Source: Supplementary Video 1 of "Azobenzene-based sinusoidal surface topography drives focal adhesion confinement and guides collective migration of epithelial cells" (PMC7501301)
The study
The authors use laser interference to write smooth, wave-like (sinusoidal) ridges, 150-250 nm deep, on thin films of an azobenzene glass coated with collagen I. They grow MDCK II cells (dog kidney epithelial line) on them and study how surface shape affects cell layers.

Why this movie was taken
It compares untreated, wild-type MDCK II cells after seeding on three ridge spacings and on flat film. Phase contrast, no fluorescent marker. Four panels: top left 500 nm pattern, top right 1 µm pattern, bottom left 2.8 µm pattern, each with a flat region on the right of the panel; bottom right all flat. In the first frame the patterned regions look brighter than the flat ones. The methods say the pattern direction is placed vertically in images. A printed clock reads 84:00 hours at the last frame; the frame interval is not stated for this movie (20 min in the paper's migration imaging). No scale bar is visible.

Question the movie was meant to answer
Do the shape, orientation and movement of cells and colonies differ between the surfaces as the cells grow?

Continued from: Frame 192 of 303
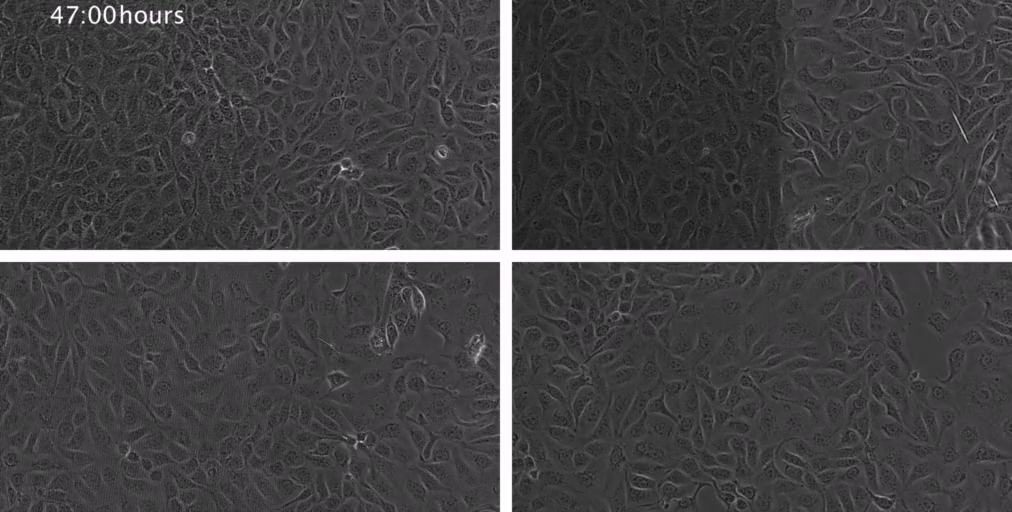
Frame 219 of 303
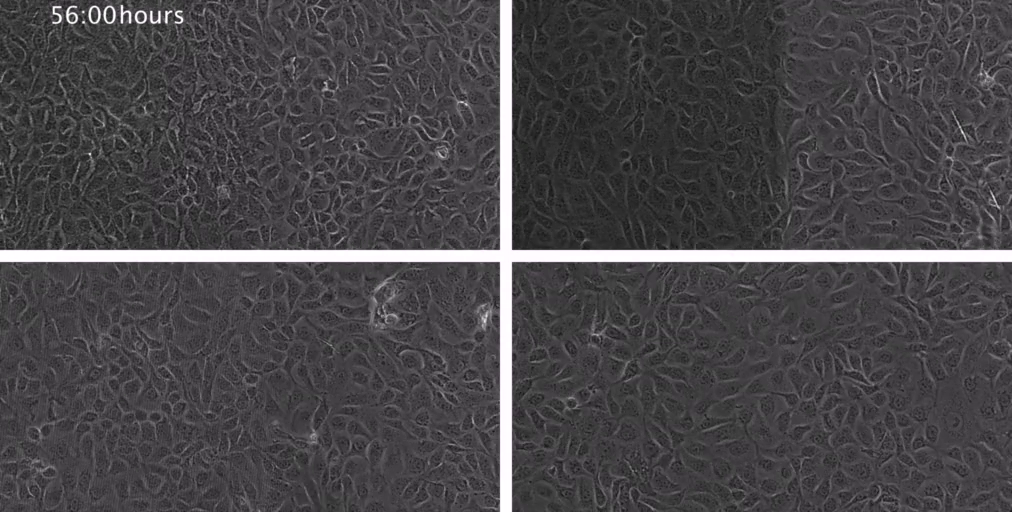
The cells complete a continuous covering and keep adding numbers, so growth now means packing more cells into occupied space. The last gap in the all-flat panel narrows by 48:40, is bridged near 50 h, and its two remnants close by about 52 h. The cells there remain broad at 56:00, probably because those facing open space spread thin and have not yet been compressed or divided.

Rounded doublets recur on flat and ridged surfaces. Several on flat film at 53:00 are no longer distinct by 54:40, which fits daughters re-spreading after mitosis. Division therefore probably continues after contact, so contact inhibition is not yet complete. Not every bright cell need be dividing: one beside the 2.8 µm pattern is round at 53:00 and 54:40, then leaves an irregular remnant, perhaps from death or extrusion.

Beside the 500 nm ridges, flat film now carries small, dense cells too, weakening the earlier difference, and cells on those ridges show a weak shared axis along them. On 1 µm ridges some cells still lie along the ridges, but many are short or oblique; on 2.8 µm, shapes are increasingly compact. Outlines still rearrange everywhere, so the sheets have not jammed.

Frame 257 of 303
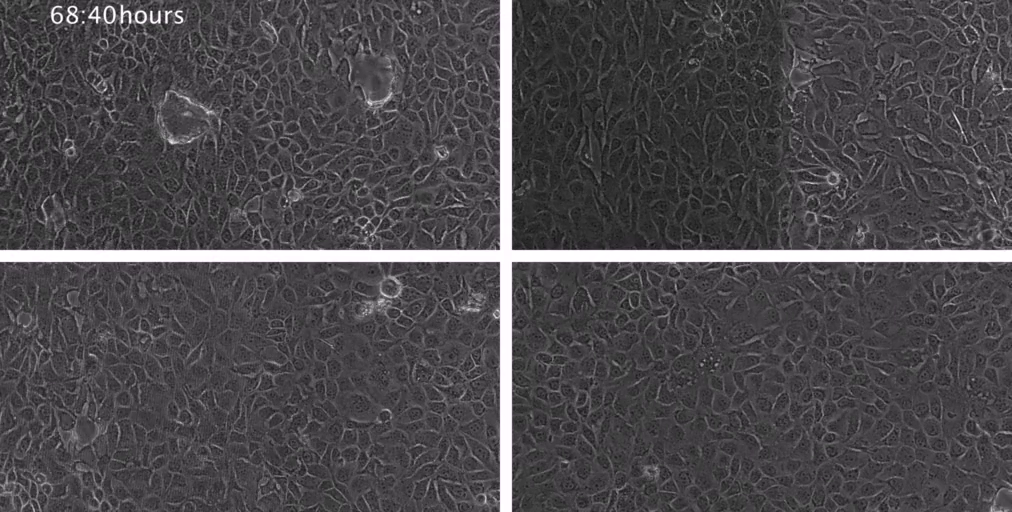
The cells are moving from covering the surface to packing it, and the mature sheet now looks locally unstable. On flat film and much of the 500 nm pattern, cells become smaller and more polygonal, with crisper outlines. Continued division probably supplies this crowding, which leaves little room for elongation. Some cells on the 1 µm ridges still lie along them, so guidance weakens without vanishing.

On the 500 nm ridges, a rimmed area without clear cell outlines opens by 61:40, is lost by 62:20 among small puckered, sharp-edged cells, and returns at the same place by 64:00. Its rim brightens, then becomes angular as it shrinks by 68:40; a second develops from about 65:20 on the adjoining flat film. MDCK sheets are known to pump fluid basally, lifting fluid-filled domes after about three days in another study (PMC10690596). Vanishing within 20 min is far faster than the hours earlier gaps took to close, which favours a lifted sheet settling back over a healing tear, though phase contrast cannot prove the lift.

Beside the 1 µm ridges, what appears to be one round cell persists from 64:20 to 68:40, more consistent with death or extrusion than ordinary mitosis.

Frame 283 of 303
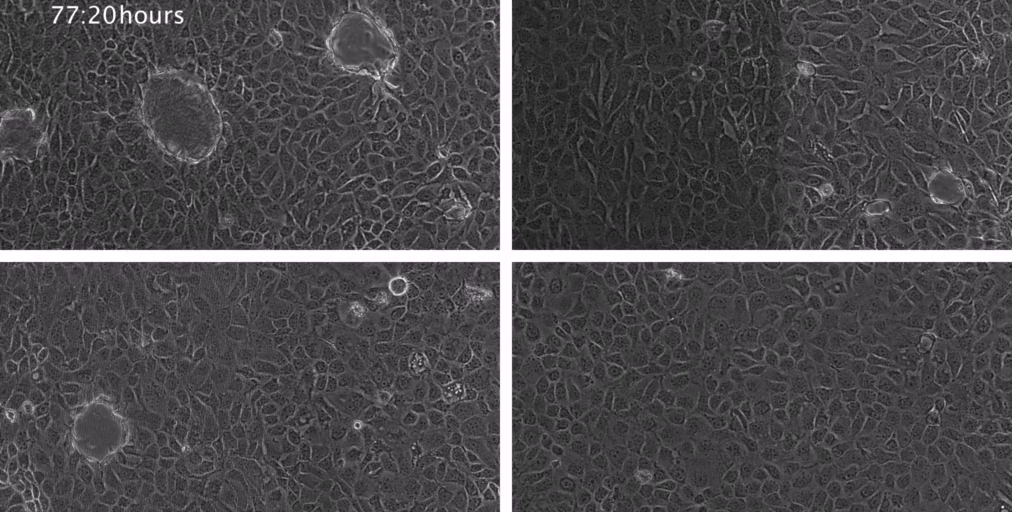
The sheets now behave like a mature, transporting epithelium. On the 500 nm ridges, the first clear area collapses between 68:40 and 69:00 into a puckered patch, reopens at the same place from about 70:40, and swells into a smooth oval by 77:20, more than twice its earlier outline. Its neighbour on the adjoining flat film becomes bean-shaped and then loses its lower lobe by 74:40, and a third appears on the ridges far from the border. Such abrupt collapse and refilling favours fluid-filled domes over tears. Probably Na+/K+-ATPase drives salt and water beneath a sheet sealed by tight junctions; a leak or lost junction lets it sag, and resealing lets pressure rebuild. Phase contrast cannot prove the lift.

Another dome grows on the 2.8 µm ridges from about 73:00, where a small clear patch had come and gone. On flat film beside the 1 µm ridges, a small one at the border puckers by 74:00 and another grows from about 74:20, so doming does not require ridges.

Some spindle cells still follow the 1 µm ridges. On flat film, a doublet at 74:20 is gone by 76:00, suggesting continued division, while a bright ring beside the 2.8 µm pattern persists throughout, probably a dead or extruded cell.

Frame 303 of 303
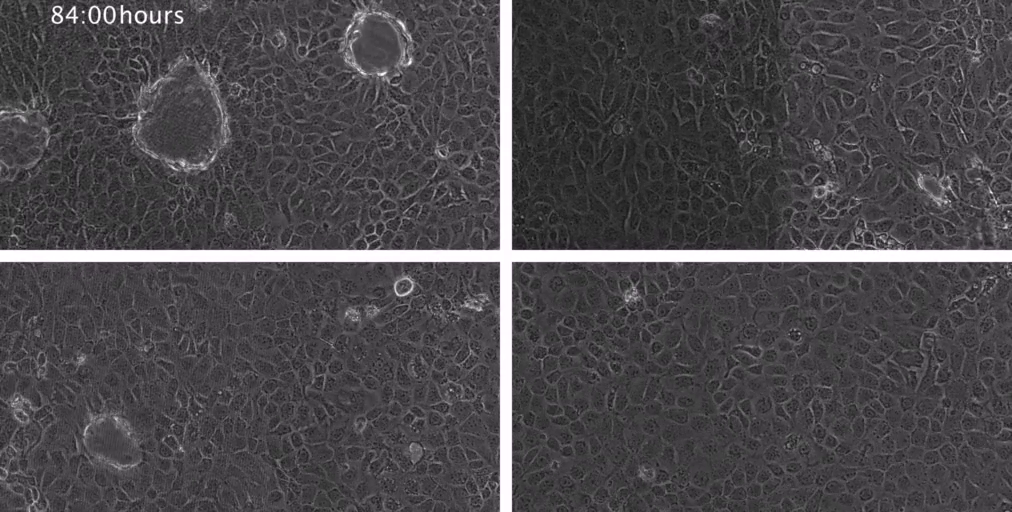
The domes now behave as separate fluid compartments, each with its own balance of pumping, leak and adhesion. On the 500 nm ridges, the largest grows by about a quarter in outlined area, rounds until about 80:40, then gains a pointed end by 81:40 and keeps it, probably because cells at its edge resist detachment unevenly. Its neighbour on the adjoining flat film indents near 80:20 and then becomes smooth and round by 84:00 without a clear change in size; cells at its rim stretch radially, as expected if the lifted sheet pulls on them. Over the same hours the dome on 2.8 µm ridges puts out a side lobe and settles into an oblique oval with a clear centre about half as large, and the one on flat film beside the 1 µm ridges collapses after 80:40 into a puckered patch, probably as fluid leaks out. Such opposite fates argue for local causes, such as a broken seal or uneven tension, not a general loss of transport.

On the 1 µm ridges, some cells still lie along them, but more are now short and polygonal. Shallow ridges therefore guide sparse cells most clearly; in the crowded sheet, junctions and packing probably dominate, although a weak shared axis remains on all three spacings and on none of the flat areas. The all-flat sheet remains intact and undomed.

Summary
MDCK cells grip collagen through integrins, pull with actomyosin and join neighbours through E-cadherin. Here scattered cells became a crowded, probably fluid-transporting sheet over 84 h. The opening (frames 1 to 51) is a held image. By 9 h, cells on flat film had drawn branching chains into compact islands, while cells on 1 µm ridges formed slender files. By 22-34 h, colonies loosened and merged, files on 2.8 µm ridges joined sideways into a sheet, and a dense front covered the 500 nm ridges. Rounded doublets suggest division added cells throughout. The last visible gap closed by about 52 h, but packing continued and cells became smaller and more polygonal. From about 61 h, clear rimmed areas appeared, collapsed within 20 min and refilled, most likely fluid-filled domes as ions and water were pumped beneath the sealed sheet.

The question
The movie largely answers yes. Cell shape and orientation differ most clearly while cells are sparse: cells lie along the ridges most strongly on 1 µm, less on 500 nm and 2.8 µm, and share no axis on flat film. Colonies differ too: narrow files form on 1 µm and later 2.8 µm ridges, islands on flat film (frames 78-154). Movement is also biased: at 9-22 h about 74% of steps on 1 µm, 65% on 2.8 µm and 57% on 500 nm run within 30° of the ridges, against 33-44% on flat film, where chance gives a third. Extension of long cells may inflate this. Crowding erodes guidance in turn: on 500 nm by 28-34 h, when a dense oblique front arrives, and on 2.8 µm after about 34 h; 1 µm also weakens. A weak axis is present on all three at the end. One field per surface and unequal densities limit comparison.

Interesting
First, neighbouring domes had opposite fates. While the largest on the 500 nm ridges swelled and the one on flat film beside it held its size, the one beside the 1 µm ridges collapsed. This could mean local leaks and resealing, or uneven actomyosin tension (which steadies domes in other MDCK work, PMC10690596), rather than tissue-wide changes in pumping. I am fairly confident about doming, because clear areas vanished far faster than real gaps closed, but not about the cause. Confocal side views, ouabain, blebbistatin and ZO-1 imaging would test it.

Second, the 500 nm panel carried the earliest and largest domes, although one of its large domes, and others, formed on flat film. Earlier crowding there may have matured the seal sooner, or adhesion may be weaker. Confidence is low with one field. Matched seeding densities, replicate dome counts and detachment assays could separate these.

Third, the sheet beside the 1 µm ridges has many cells lying obliquely or across the ridge direction (frames 192, 303). An aligned sheet may steer neighbours across the border, but similarly weak tilts come and go on other flat film, so chance is at least as likely. Confidence is low. Orientation mapping against distance from the border, with and without E-cadherin blocking, would help.

